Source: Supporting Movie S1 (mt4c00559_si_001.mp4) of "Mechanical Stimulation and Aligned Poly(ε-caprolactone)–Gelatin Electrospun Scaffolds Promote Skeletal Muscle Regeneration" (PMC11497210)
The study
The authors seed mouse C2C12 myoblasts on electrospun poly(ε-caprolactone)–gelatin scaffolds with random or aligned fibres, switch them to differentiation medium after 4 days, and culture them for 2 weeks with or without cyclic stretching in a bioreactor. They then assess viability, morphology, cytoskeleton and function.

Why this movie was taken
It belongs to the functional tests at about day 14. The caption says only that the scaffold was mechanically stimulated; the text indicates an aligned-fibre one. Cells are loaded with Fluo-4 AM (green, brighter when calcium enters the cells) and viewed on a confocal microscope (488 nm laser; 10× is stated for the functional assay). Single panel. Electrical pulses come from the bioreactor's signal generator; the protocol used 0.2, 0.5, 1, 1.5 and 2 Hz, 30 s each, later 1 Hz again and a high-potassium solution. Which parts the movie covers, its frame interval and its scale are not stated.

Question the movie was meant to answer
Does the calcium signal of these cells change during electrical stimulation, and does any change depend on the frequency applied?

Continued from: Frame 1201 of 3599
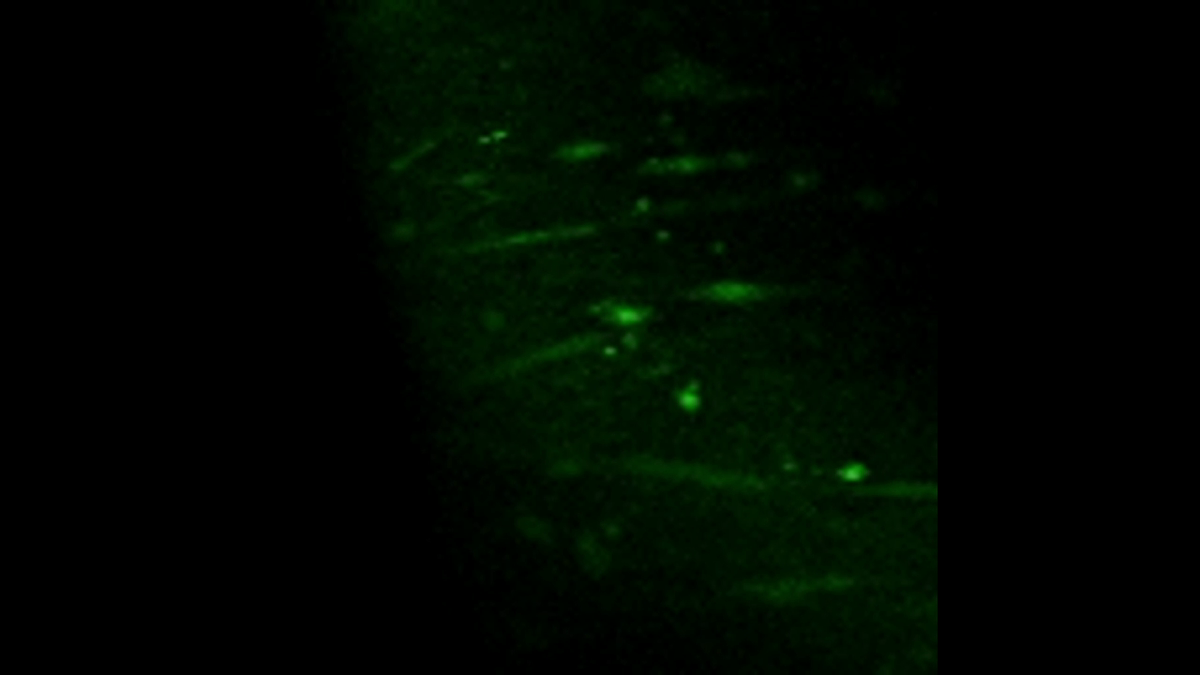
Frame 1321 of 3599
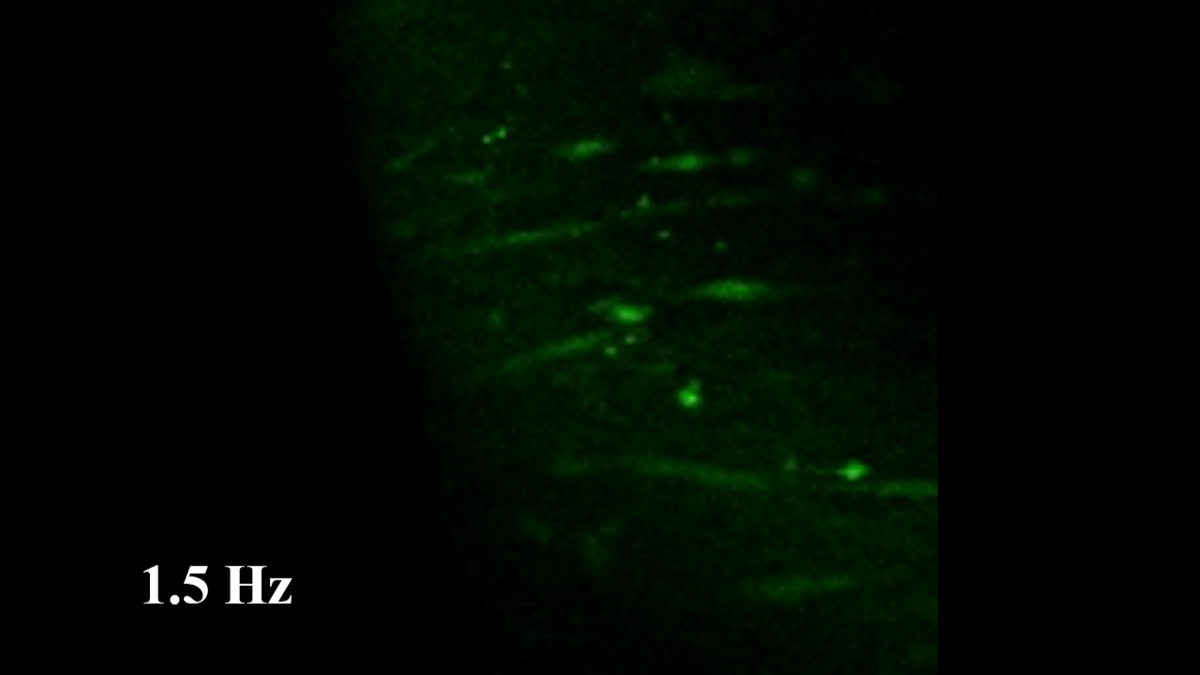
The elongated muscle cells leave their rest for a fourth time, now under pulses about 0.67 s apart. As the 1.5 Hz label reaches place, the strip beside the compact cluster rises by about half above rest, and the edge strip, the upper spindle, the long lower strip and its continuation brighten with it. The compact cells change little, so this is another pulse-triggered calcium response.

The cells then alternate between bright and dim images. At one image a second and three pulses every 2 s, alternate images would fall at two different phases of the flash. In the dim ones the strip is still above rest, by roughly a quarter of its rise. Some calcium therefore probably remains a fraction of a second after a pulse, so a little may be left when the next arrives, but there is no climbing plateau. The dim state at the end is one of these low phases.

The spindle below the lower strip, silent until now, flashes for the first time several seconds into the block. It lights when the others are dim, probably because the laser reaches it later in each scan.

At the end, responding and compact cells shift together, so the scaffold has moved. A pull from contracting cells is possible but not shown.

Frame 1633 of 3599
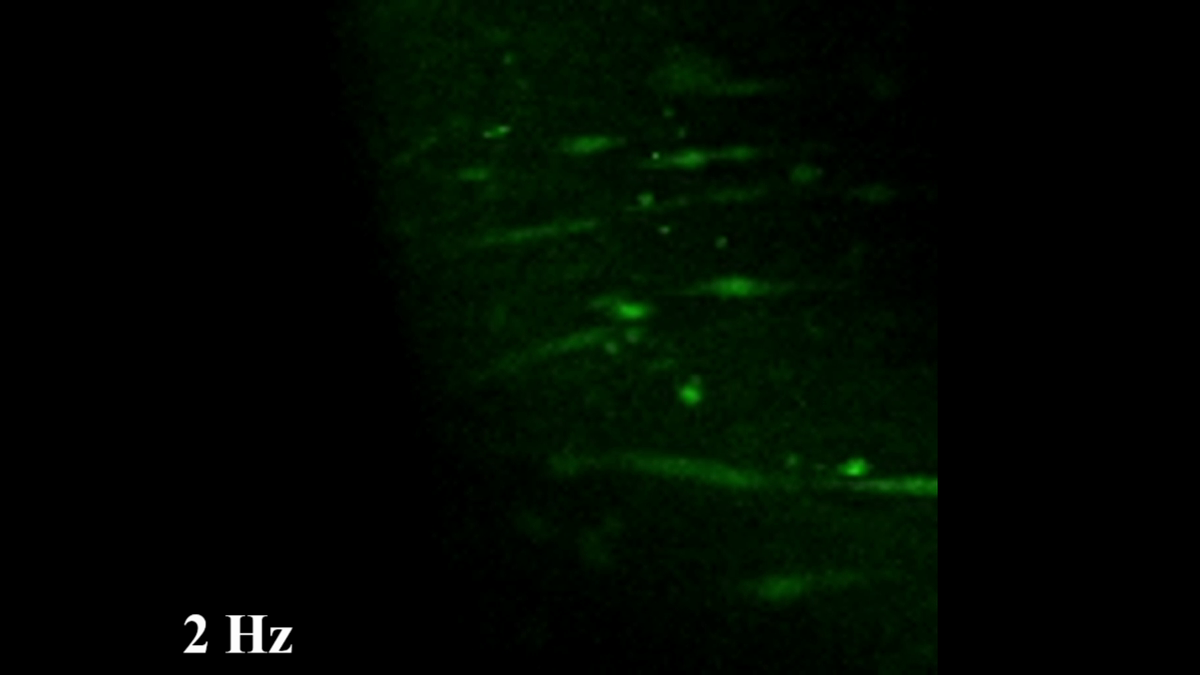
The elongated muscle cells follow the 1.5 Hz pulses unequally, rest, and respond again as 2 Hz begins. The upper spindle keeps flashing at full height to the end of the block. The strip beside the compact cluster weakens to less than half its earlier flash, though its resting level also drops after the scaffold shift, so focus may contribute. The lower strip's continuation flashes normally, then abruptly falls silent for about the last 8 s while neighbours continue. Its membrane may have stopped following the pulses, since a loss of field or light would silence the others too.

Once the label leaves, the cells are quiet within a second or two, as expected if SERCA and membrane pumps clear calcium when release stops.

At the 2 Hz onset the long lower strip and its continuation brighten far more than at any lower rate, with the spindle below them. The strip beside the cluster and the upper spindle follow one image later and more modestly, as expected if the first pulse fell partway through a line-by-line scan. The silent continuation has therefore recovered during the rest. Pulses 0.5 s apart may let calcium add up in the lower cells, but these images meet the pulses in step and may simply catch their peaks.

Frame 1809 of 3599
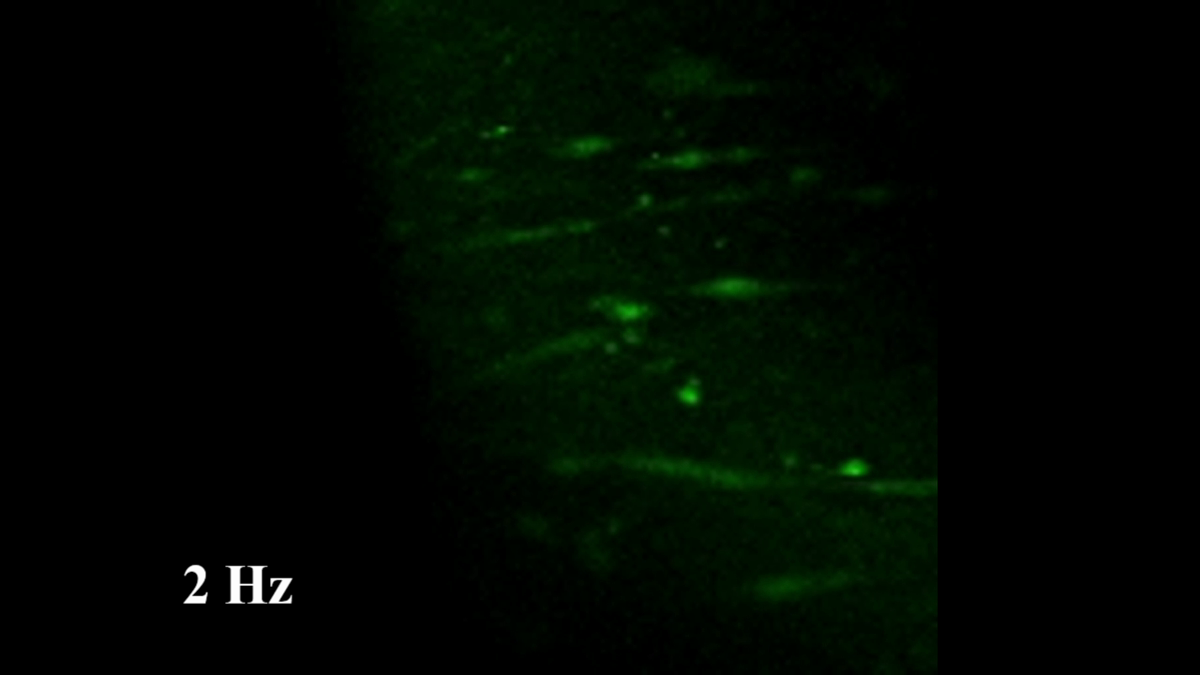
The muscle cells do not respond evenly through the 2 Hz block. The lower strip's continuation holds its strong signal for about the first ten seconds, then falls to rest in about three and stays there apart from a few brief flashes. The long lower strip loses about two fifths of its rise at the same time and then recovers slowly. The spindle below it fades within a second or so and climbs again later. The upper spindle ebbs gradually, and the strip beside the compact cluster ends only slightly above rest. The compact cells dim only slightly, so bleaching or a field-wide loss of light explains little of this.

The continuation repeats the sudden silence it showed at 1.5 Hz, and it came sooner. Its membrane may fail to follow sustained rapid pulses, for instance through inactivated sodium channels. Its occasional flashes argue against empty stores, though RyR1 inactivation remains possible.

The images again meet the pulses in step, so a slow slip in phase could turn peaks into troughs without any change in the cell, and the scaffold drifts during this stretch. The partial fall of the lower strip is therefore not proof of weaker release, and neither strip shows calcium building steadily.

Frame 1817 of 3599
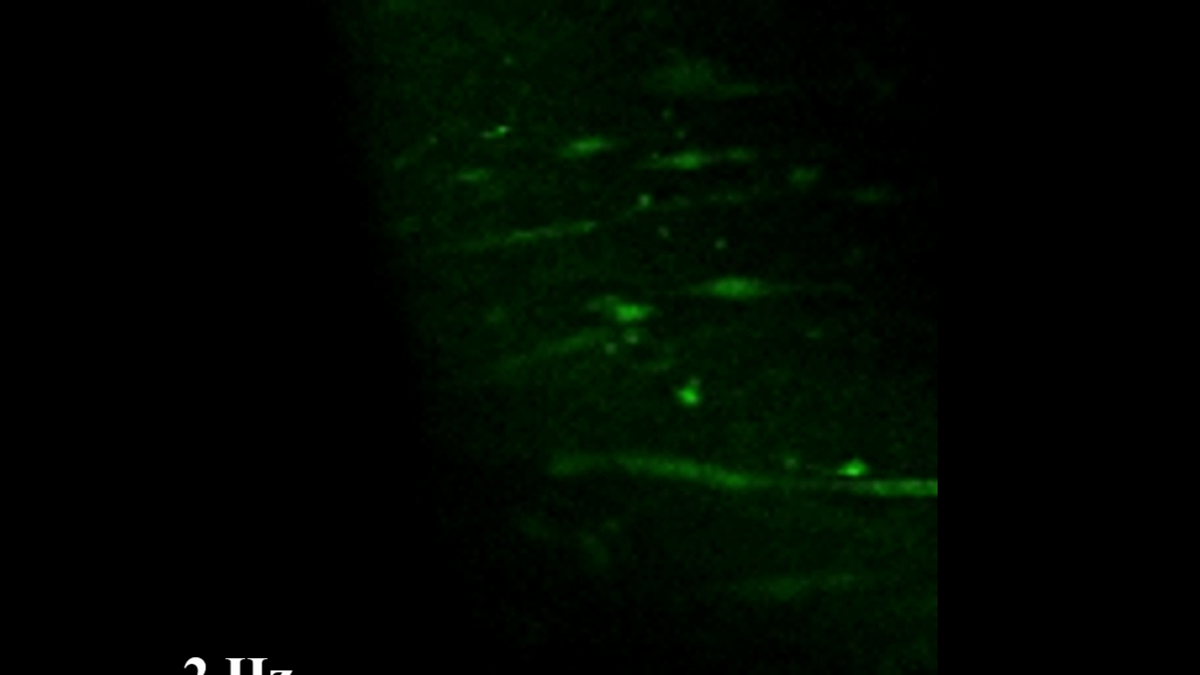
The muscle cells do not fall quiet together as the 2 Hz block ends. While the label slides away, the long lower strip brightens and its continuation, near rest for most of the preceding seconds, flashes strongly. The spindle below the lower strip dims toward rest, the strip beside the compact cluster is already little above it, and the compact cells barely change.

The lower strip and its continuation are most simply answering one of the last pulses with another calcium release. The continuation's height, close to its early 2 Hz level, shows that its calcium source was not exhausted. Its preceding silence is then better explained by missed pulses, or by images that fell between flashes, than by severe store depletion or lasting RyR1 inactivation.

Neighbours need not change in the same direction in one image, because the laser scans them at slightly different times after a pulse and each clears calcium at its own pace. The scaffold also shifts very slightly, but too little to explain such a strong rise in one pair of structures, so a calcium release is the likeliest cause.

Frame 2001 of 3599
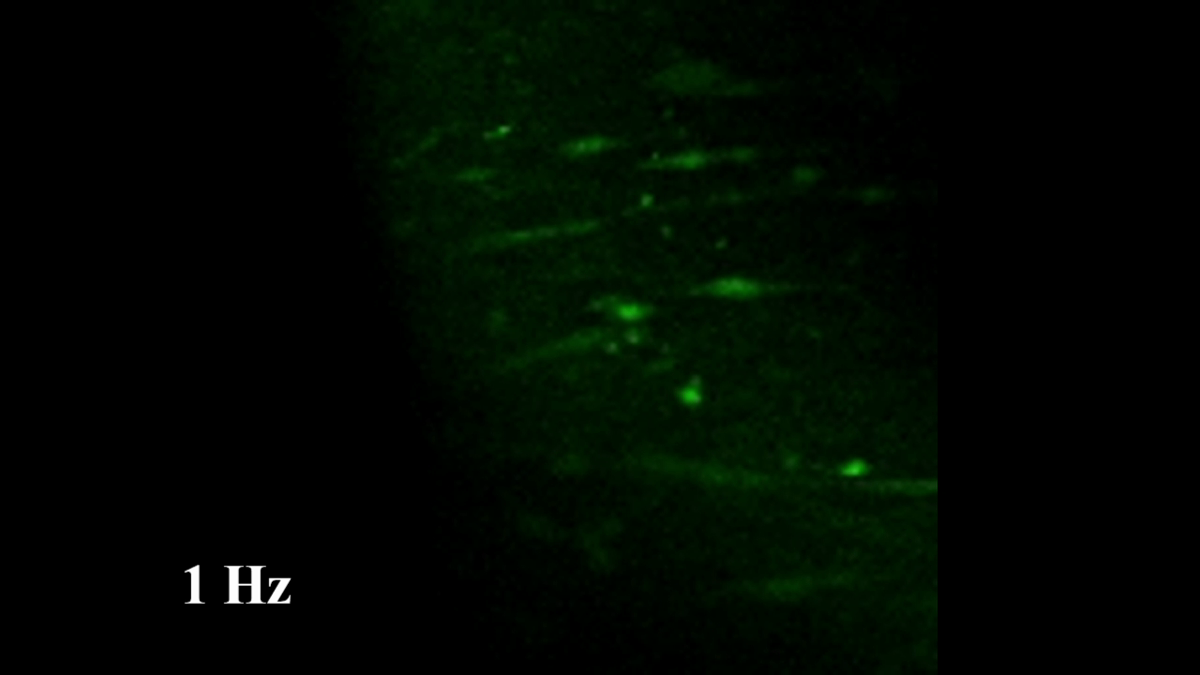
The elongated muscle cells return to rest after the 2 Hz block. The long lower strip and its continuation away from the scaffold edge lose nearly all their raised signal within about two seconds, and the upper spindle falls back at the same time. The strip beside the compact cluster was already close to rest and shows no clear fall. The compact cell touching the continuation keeps its brightness and position, so a focus change does not explain the collapse. Once pulses stop, SERCA and membrane pumps can clear the load without new release to oppose them, and the cells then stay quiet through the gap.

The returning 1 Hz label tests whether the cells still respond after faster pacing. The upper spindle and the lower strip's continuation brighten slightly as it settles in place, and the strip beside the cluster by barely more than flicker; the long lower strip stays dim. Some cells therefore do respond again. How strongly cannot be judged yet, because images in step with the pulses may catch these flashes away from their peak.

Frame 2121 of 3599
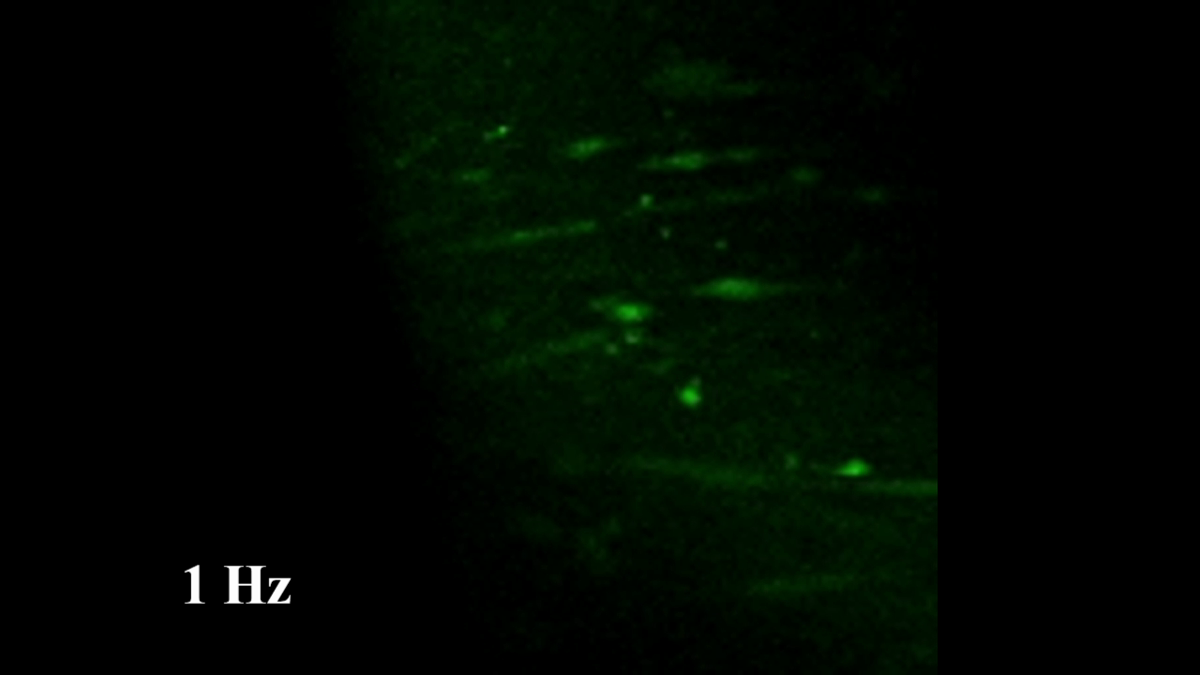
The elongated muscle cells respond weakly to the repeated 1 Hz pulses. The upper spindle starts slightly raised and ebbs, the lower strip's continuation stays a little above rest, and the strip beside the compact cluster holds at most a faint rise. The strip nearer the edge is nearly constant, and the long lower strip stays dim, with no return of its strong 2 Hz signal.

These rises are about a third to a half of those in the first 1 Hz block in the upper spindle and the continuation, and about an eighth in the strip beside the cluster. Smaller release after faster pacing, through partial store depletion, RyR1 inactivation or reduced excitability, could explain this. The images still meet the pulses in step, however, so they may now be catching each flash late, after most of its calcium has been cleared. Dye loss or the scaffold's changed focus could also hide part of it, especially in the strip beside the cluster, whose resting signal fell earlier. Fatigue is therefore possible but not shown. The compact cells hold their place and nearly their brightness, and no cell clearly shortens, so contraction is not evident.

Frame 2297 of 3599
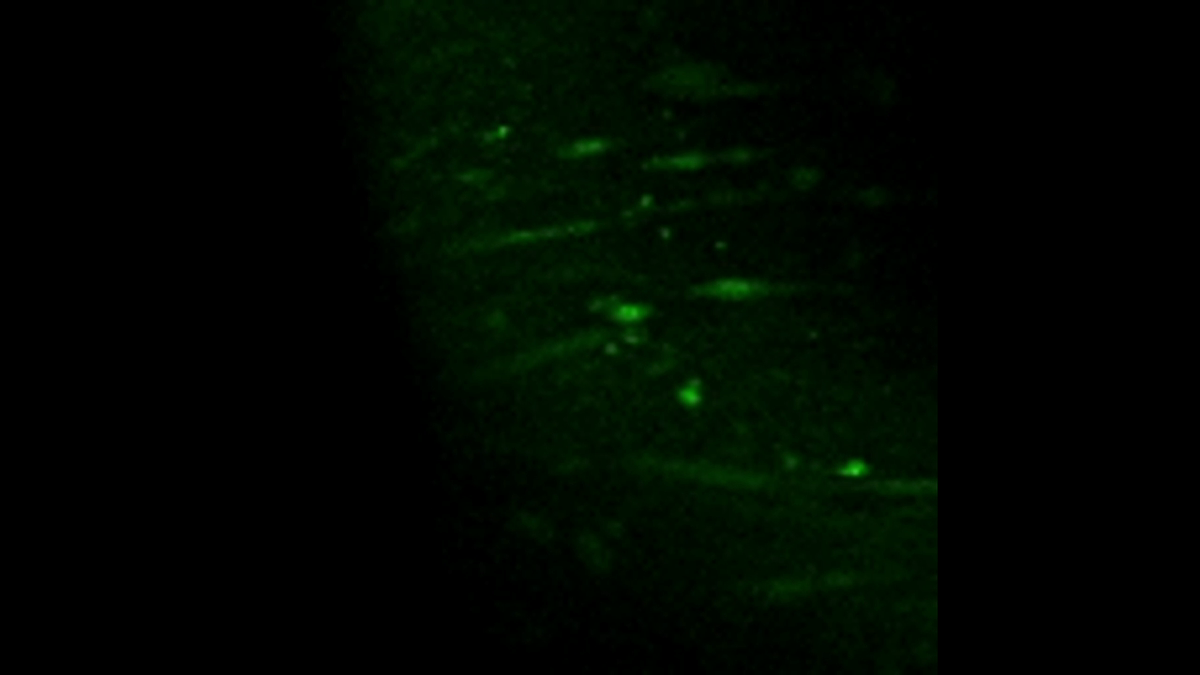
The muscle cells pass from the repeated 1 Hz block into an unlabelled gap with only a small change in Fluo-4 signal. The upper spindle and the lower strip's continuation, which had been slightly raised, drop to rest within a second or two as the label leaves. The strip beside the compact cluster, the strip nearer the edge and the long lower strip show no fall beyond flicker. The small step confirms that the pulses were still releasing some calcium in at least two cells until the block ended, and that SERCA and membrane pumps cleared it promptly.

There is no fall like the lower strip's collapse after 2 Hz, so the visible response to the second 1 Hz train was weak. It was smaller than after the first 1 Hz block, but images locked to one phase of the pulses cannot show whether release itself had declined.

The compact cells hold nearly steady. The low, even signal that follows argues against lasting calcium overload after all the pulses.

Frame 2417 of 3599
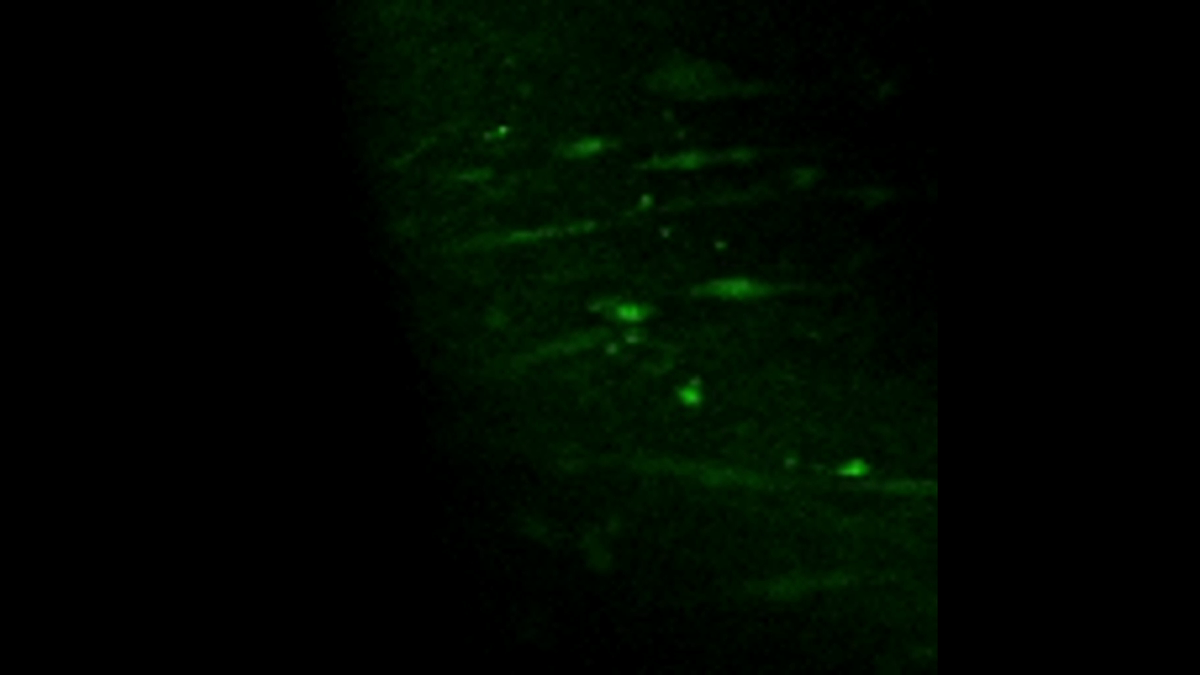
The muscle cells stay at rest, with no pulses marked and no shared rise in Fluo-4 signal. The strip beside the compact cluster, the strip nearer the scaffold edge and the long lower strip vary only within flicker, and the compact cells keep their brightness and position. No cell visibly shortens.

Resting calcium is therefore probably stable, with leak and entry matched by SERCA and membrane pumps. The continued quiet supports the view that the earlier larger rises needed pulses rather than arising spontaneously, although brief flashes could be missed. The cells also show no delayed calcium climb after pacing, which argues against lasting damage to calcium control, at least in the cells seen here.

This rest cannot show whether the stores are full or whether the weak second 1 Hz response was fatigue; that would need another stimulus. It does give a steady baseline if the high-potassium test follows.

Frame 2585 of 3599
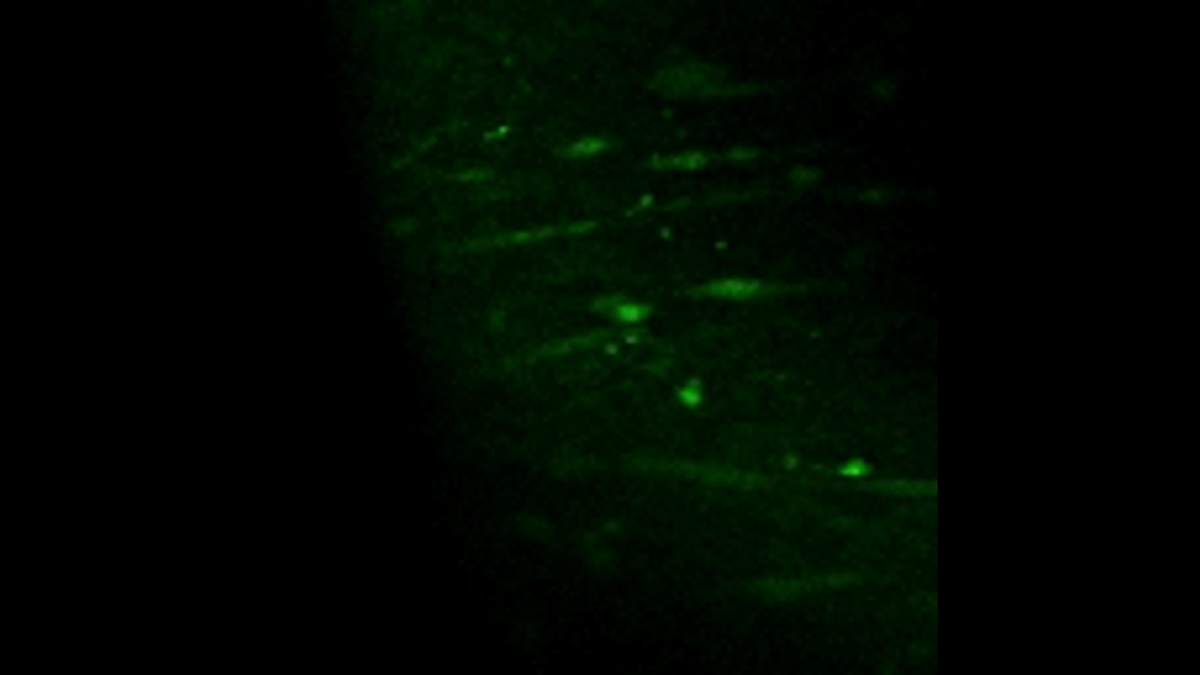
The muscle cells remain at rest, with no pulses marked and no Fluo-4 change beyond flicker. The strip beside the compact cluster, the strip nearer the scaffold edge and the long lower strip keep the same low signal, the compact cells hold their brightness and position, and no cell shortens.

This rest now outlasts the earlier gaps between pulse blocks, so the absence of shared rises further supports pulses as the trigger for the larger responses, although brief spontaneous flashes could still be missed. Calcium leak and entry are probably still matched by SERCA and membrane pumps.

There is no sign yet of the high-potassium test. High potassium would be expected to depolarise excitable cells together, opening Cav1.1-linked release and raising calcium for longer than a single pulse does. Either the solution has not reached these cells or they have not responded; without a mark for its addition, the quiet cannot be read as failure.

